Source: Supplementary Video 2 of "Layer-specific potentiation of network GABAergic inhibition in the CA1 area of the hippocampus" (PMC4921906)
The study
The authors stain 350 µm sagittal slices of dorsal hippocampus from adult male C57BL/6-N mice with the dye Di-4-ANEPPS, stimulate the Schaffer's collateral pathway electrically, and image membrane potential changes across the CA1 region and its layers, using drugs to separate excitatory and inhibitory components.

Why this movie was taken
It is part of the basic description of the evoked signals, here with the GABA A receptor blocker picrotoxin (100 µM) in the bath; companion movies show other drug conditions. One panel: a grey image of the slice with a colour overlay of normalised fractional fluorescence change. Green to red means depolarization, blue to purple hyperpolarization. Values outside a region drawn around CA1 were set to zero, and a 5 x 5 pixel spatial filter was applied. A bipolar electrode in the proximal stratum radiatum gives a 200 µs pulse; it is not labelled. Acquisitions average 15 repeats. Frames are 2.2 ms apart; the printed clock runs from 94.60 to 154.00 ms. Stimulus time is not stated; no scale bar.

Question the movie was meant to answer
With GABA A receptors blocked, how does the membrane potential signal in CA1 change over space and time around the stimulation?

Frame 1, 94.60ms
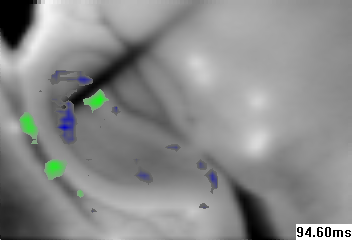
The tissue is hippocampal CA1, where pyramidal cells line up their cell bodies in one curved sheet, with basal dendrites in stratum oriens on one side and apical dendrites in stratum radiatum on the other. Schaffer collaterals, the axons of CA3 pyramidal cells, run through radiatum and release glutamate onto those apical dendrites, mainly opening AMPA receptors. The same axons also excite interneurons, whose GABA normally opens chloride channels within milliseconds and limits the size, duration and spread of the excitation. Picrotoxin blocks those channels, so the coming pulse tests what excitation does without this brake; GABA B inhibition should remain. Di-4-ANEPPS sits in all membranes, so each point reports the summed voltage of many dendrites, somata, axons and some glia, not single cells.

At present CA1 appears to be at rest. Small depolarized and hyperpolarized patches are scattered across the region, and none forms a continuous band along a layer or a focus spreading from the dark oblique shaft, probably the electrode, that ends in the tissue. Even the hyperpolarized patch beside its tip is most likely residual baseline fluctuation or an edge effect, since fast GABA A inhibition is blocked. Picrotoxin alone has therefore not produced visible, organized activity in this frame.

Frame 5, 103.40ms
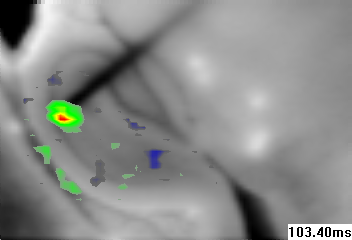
The electrical pulse has probably fired between 99.00 and 101.20 ms, and membranes beside the electrode tip are depolarizing in a compact focus in proximal stratum radiatum, just on the apical side of the cell body layer. The tissue there had no organized signal at 99.00 ms, a weak, broken rim of depolarization around the tip at 101.20 ms, and a strong focus by 103.40 ms. Companion recordings from another slice also brighten beside the tip at 101.20 ms, so the weak rim is probably the start of the response. A rise this fast and this local fits Schaffer collateral axons, and perhaps nearby dendrites and somata, being driven directly by the current. AMPA receptor EPSPs are probably starting too, since glutamate release adds only a millisecond or two. One 2.2 ms frame cannot separate these contributions.

The rest of CA1 has not clearly joined in. Faint depolarized patches toward stratum oriens and the alveus are no stronger than those before the pulse, so I would not call them spread. The hyperpolarization beside the tip grew larger and stronger at 96.80 ms, then was almost gone at 99.00 ms, before any response. It is therefore probably baseline fluctuation, and it shows how large an uncaused patch can be in this recording. Losing GABA A inhibition has not yet visibly widened the response, probably because synaptic recruitment is only beginning.

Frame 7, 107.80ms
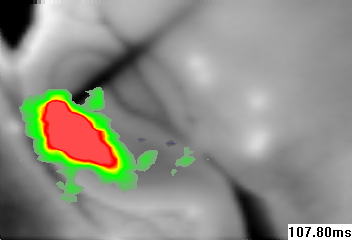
The Schaffer collateral volley is now probably recruiting CA1 synaptically, as glutamate opens AMPA receptors on successive apical dendrites. By 105.60 ms the small focus had become a strong oval. By 107.80 ms it is a band reaching about twice as far from the electrode along stratum radiatum, the course expected of the collaterals. Growth over two frames, after the brief pulse should have ended, favours EPSPs over direct axonal firing alone, though conducting axons still contribute.

Near the electrode the strong depolarization is not confined to radiatum. Already at 105.60 ms it crosses the cell body layer, and by 107.80 ms it reaches well into stratum oriens, whereas its advancing end stays on the apical side. Dendritic current reaching somata and basal dendrites, EPSPs on basal dendrites, or direct excitation of cells close to the tip could each do this; spatial filtering may widen it. Some pyramidal cells may be firing, but the summed signal cannot show this. The strong core exceeds the display scale, hiding further gains in amplitude there.

Feedforward GABA A inhibition usually arrives within milliseconds of the EPSP, so its loss should now matter. No organized hyperpolarization opposes the spread, but without a control I cannot credit its width to picrotoxin.

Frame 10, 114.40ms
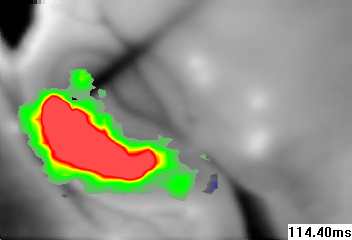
Excitation is travelling on along CA1, away from the electrode and the CA3 end, and apical dendrites farther along are now depolarizing as strongly as the display can show. The strong band still lengthens in every frame, but by only about a third of its jump from 105.60 to 107.80 ms, and the steps shrink slightly. It bends with the curve of stratum radiatum. This fits recruitment along the Schaffer collateral path. A volley conducted at steady speed should not slow in this way, so the edge probably marks where increasingly weak or slowly summing EPSPs cross a display level, as much as axonal conduction. With no scale bar, I cannot compare its speed with a fibre volley.

Across the layers, the far part of the band also widens until it meets the cell body layer, while near the electrode strong depolarization stays in stratum oriens as well as radiatum. Cells near the electrode have not visibly repolarized some 11 ms after the focus appeared, so the far region joins an ongoing response. Sustained AMPA current, probably joined by NMDA current as depolarization relieves magnesium block, could support this when GABA A shunting is absent. GABA B inhibition typically builds over tens of milliseconds. The small hyperpolarized patch at the far end appears in one frame only, so I would not call it inhibition.

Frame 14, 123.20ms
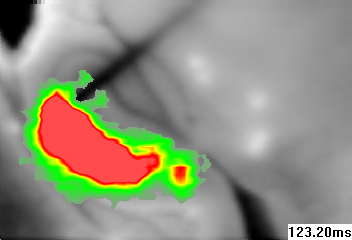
CA1 has moved from spreading along its length to holding its depolarization. The strongly depolarized band stops lengthening after 114.40 ms, and its far edge then only shifts back and forth between frames. The stimulated collateral volley has probably passed, and farther out fewer active axons may reach each dendrite, leaving EPSPs there weaker. Across the layers, however, strong depolarization keeps growing: its area on the stratum oriens side of the cell bodies is about a third larger than at 114.40 ms, while the apical side hardly changes. Somata and basal dendrites are thus probably still gaining charge from the dendrites, or firing, after recruitment along radiatum has ended.

Beyond the far edge, weaker depolarization becomes more continuous, and by 123.20 ms a small spot reaches the strong range. That could be late summation, but it is small enough to be fluctuation on top of the weak response, so I would not call it a new focus.

Cells near the electrode remain strongly depolarized about 20 ms after the focus appeared. Di-4-ANEPPS follows voltage rapidly, so dye lag cannot explain this. Unshunted AMPA and NMDA currents are likely, perhaps with a slow glial response to released potassium. The saturated core could be decaying unseen. The hyperpolarized patch at the far end vanished within one frame, so organized inhibition is still not visible.

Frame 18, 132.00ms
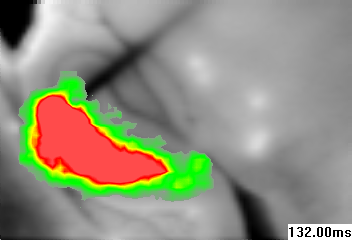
CA1 is still depolarized nearly 29 ms after the focus appeared, and by 132.00 ms the strong area is the largest yet, so repolarization has not visibly begun. The strong band shortens slightly at 125.40 and 127.60 ms, then reaches a little farther along stratum radiatum than before. Most of the gain is across the layers: near the electrode, strong depolarization extends through stratum oriens almost to the alveus, covering over a quarter more area on that side than at 123.20 ms, while the apical side ends about where it started. Somata and basal dendrites there probably share more of the dendritic depolarization. The edge wavers from frame to frame, so the exact peak is uncertain, but growth on this side has continued since 114.40 ms.

AMPA current from one volley normally fades sooner, so a plateau this long makes slower NMDA current more likely, though pyramidal cell after-firing or glial depolarization could also contribute. The spot of strong signal farther along CA1 fades within one frame, and the weaker signal there keeps fluctuating, which argues against a second focus. No new wave crosses CA1, but the mask hides any re-excitation in CA3. GABA B inhibition, if building, has not visibly ended the response.

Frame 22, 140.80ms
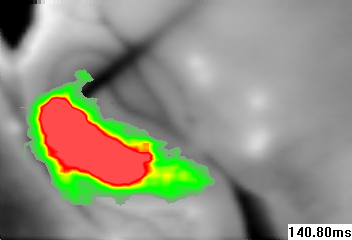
CA1 has lost the extra spread it reached at 132.00 ms but is otherwise still holding its plateau. The strong area at 140.80 ms is about the same as between 116.60 and 129.80 ms, so repolarization is not yet established. The retreat is uneven across the cells. On the stratum oriens side the strong area falls by more than a quarter, while over the apical dendrites it is almost unchanged. The band also ends closer to the electrode than at 132.00 ms.

Somata and basal dendrites may therefore be the first to fall, perhaps as pyramidal cell firing ends or as calcium-activated potassium currents build near the soma. But the signal there lies close to the display limit, so a small decline everywhere could also show first on that side. Apical dendrites could still be held by NMDA current. No hyperpolarization appears that would single out GABA B.

Dendrites farther along CA1 stay weakly depolarized. A narrow strong tongue runs out to them at 134.20 ms and shrinks to a speck by 136.40 ms, so it is probably fluctuation near that limit rather than a renewed wave. Some 37 ms after onset, the core remains saturated.

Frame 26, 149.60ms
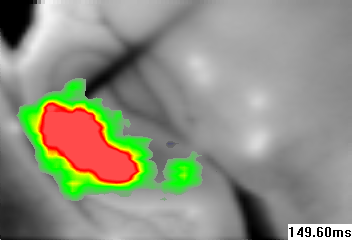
CA1 is now probably repolarizing, slowly: for the first time since the response spread, the strong area drops below the range it held through the plateau. It first does so at 143.00 ms and by 149.60 ms has lost about a fifth of its 140.80 ms extent, by similar fractions on the apical and stratum oriens sides. Cells near the electrode remain strongly depolarized some 46 ms after onset. The far edge retreats unevenly: it pulls back at 143.00 ms, partly recovers by 147.40 ms, then withdraws again. Loss on both sides of the cell bodies fits a general decline, for example of NMDA current, better than recovery of one layer, although the saturated core hides its amplitude.

Dendrites farther along CA1 stay weakly depolarized, and by 149.60 ms a gap partly separates them from the main band. Strong specks appear there at 143.00 and 147.40 ms and fade by the next frame. Their return to nearly the same place could reflect a lingering local response fluctuating near the display limit, but gives no evidence of a new wave.

A tiny hyperpolarized speck appears along the apical margin at 145.20 ms, is still there at 147.40 ms and has shifted by 149.60 ms. GABA B or other potassium currents could contribute, but it is far smaller than the patch seen before the pulse, so it is more likely noise than organized inhibition.

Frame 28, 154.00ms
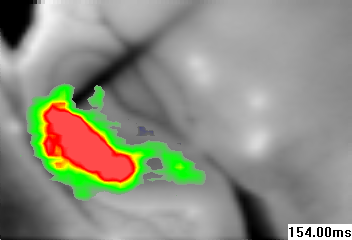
CA1 probably continues to repolarize slowly, now by narrowing across its layers more than by shortening along them. The strongly depolarized band draws in on its apical side near the electrode by 151.80 ms and stays narrower at 154.00 ms. Its stratum oriens edge also becomes patchy, with some signal back within the display range. Strong signal now covers about a third less than at 140.80 ms. Because both flanks weaken, a general decline fits better than recovery of one dendritic layer. Fading NMDA current and potassium efflux are likely contributors.

Dendrites farther along CA1 remain weakly depolarized. A stronger extension toward them at 151.80 ms is gone by 154.00 ms, and the gap partly fills, so neither indicates a new wave or a lasting separation. A hyperpolarized speck returns at 154.00 ms close to where one lay at 145.20 and 147.40 ms. That leaves a weak local current possible, but it sits at the edge of the analysed region and is far smaller than the patch before the pulse, so noise remains likelier than GABA B inhibition.

The movie ends about 51 ms after onset with cells near the electrode still strongly depolarized, so it does not show full recovery. Prolonged excitation is what losing GABA A shunting would predict, and in other mouse slices 100 µM picrotoxin widened and prolonged the evoked dye signal (PMC10481167). Attributing the duration here to picrotoxin still requires the control recording from this slice.

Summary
Schaffer collaterals release glutamate onto the apical dendrites of CA1 pyramidal cells. GABA A inhibition normally curbs the resulting EPSPs, but picrotoxin blocks it here. Di-4-ANEPPS reports the summed voltage of neuronal and glial membranes.

CA1 showed only unorganized fluctuation until 99.00 ms, including a hyperpolarized patch beside the electrode that peaked at 96.80 ms. A weak rim of depolarization appeared there at 101.20 ms and became a strong focus by 103.40 ms, probably directly driven axons plus early EPSPs. Excitation then spread along stratum radiatum, fast at first and then in smaller steps, forming a band by 107.80 ms and approaching full length by 114.40 ms. Near the electrode, strong depolarization also crossed the cell body layer into stratum oriens, probably through current from the dendrites, basal EPSPs or direct excitation.

The band then held its length, with fluctuating edges, while strong depolarization kept growing into stratum oriens until 132.00 ms. Unshunted AMPA current and slower NMDA current probably sustained it. By 140.80 ms the oriens side had drawn back and the strong area was again at its earlier plateau. It fell below that plateau from 143.00 ms and by 154.00 ms covered about a third less than at 140.80 ms, consistent with slow repolarization. Cells near the electrode were still strongly depolarized at the end.

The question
With GABA A receptors blocked, CA1 depolarizes first beside the electrode (103.40 ms), then along stratum radiatum and, near the electrode, strongly across the cell body layer into stratum oriens (105.60 to 114.40 ms). It holds its length while widening toward oriens to 132.00 ms, returns to its plateau by 140.80 ms, and contracts slowly on both sides from 143.00 to 154.00 ms without organized hyperpolarization.

The movie answers the descriptive question partly. Onset, direction and persistence are clear. Peak amplitude and core decay are hidden by display saturation, the mask hides activity outside CA1, and recovery is not recorded. In a companion recording from another slice, whose drug condition I do not know, depolarization begins on the same clock frame but leaves the strong range after 125.40 ms. Picrotoxin at this dose widened and prolonged the evoked dye signal in other mouse slices (PMC10481167). The long response here fits that, but without the control recording from this slice, the movie cannot show how much of the spread or duration is due to picrotoxin, nor can it separate synaptic, axonal and glial signals.

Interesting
1. CA1 reached nearly full length within about 11 ms of the focus but had contracted only partly 40 ms later. NMDA current could outlast the volley. Glial depolarization by potassium could contribute, but in rat CA1 astrocytes it averaged about 1 mV and decayed over more than a second (PMC7461906), so it would not by itself explain a decline within this movie. The asymmetry is clear; its cause is uncertain. Unsaturated traces with D-AP5, then barium to block glial Kir channels (with neuronal controls), would test this.

2. Strong depolarization mostly stopped short of the end of CA1 farthest from the electrode, where weaker signal persisted and strong specks recurred in nearly the same place. Fewer active collaterals may reach those dendrites, or fibres may have been cut in slicing. The boundary is moderately convincing; the specks may be noise. Varying stimulus strength and electrode position, with local field recordings and single trials, would help.

3. No organized hyperpolarization followed within 51 ms. GABA B current may be weak, still building, or masked by excitation. Another companion recording, from a different slice, does show a lasting hyperpolarized zone beside the electrode, so the method can reveal one, but not beneath strong excitation. The absence here is weak evidence. Longer recordings with and without CGP 55845, a GABA B antagonist, would show whether it shapes the decline.

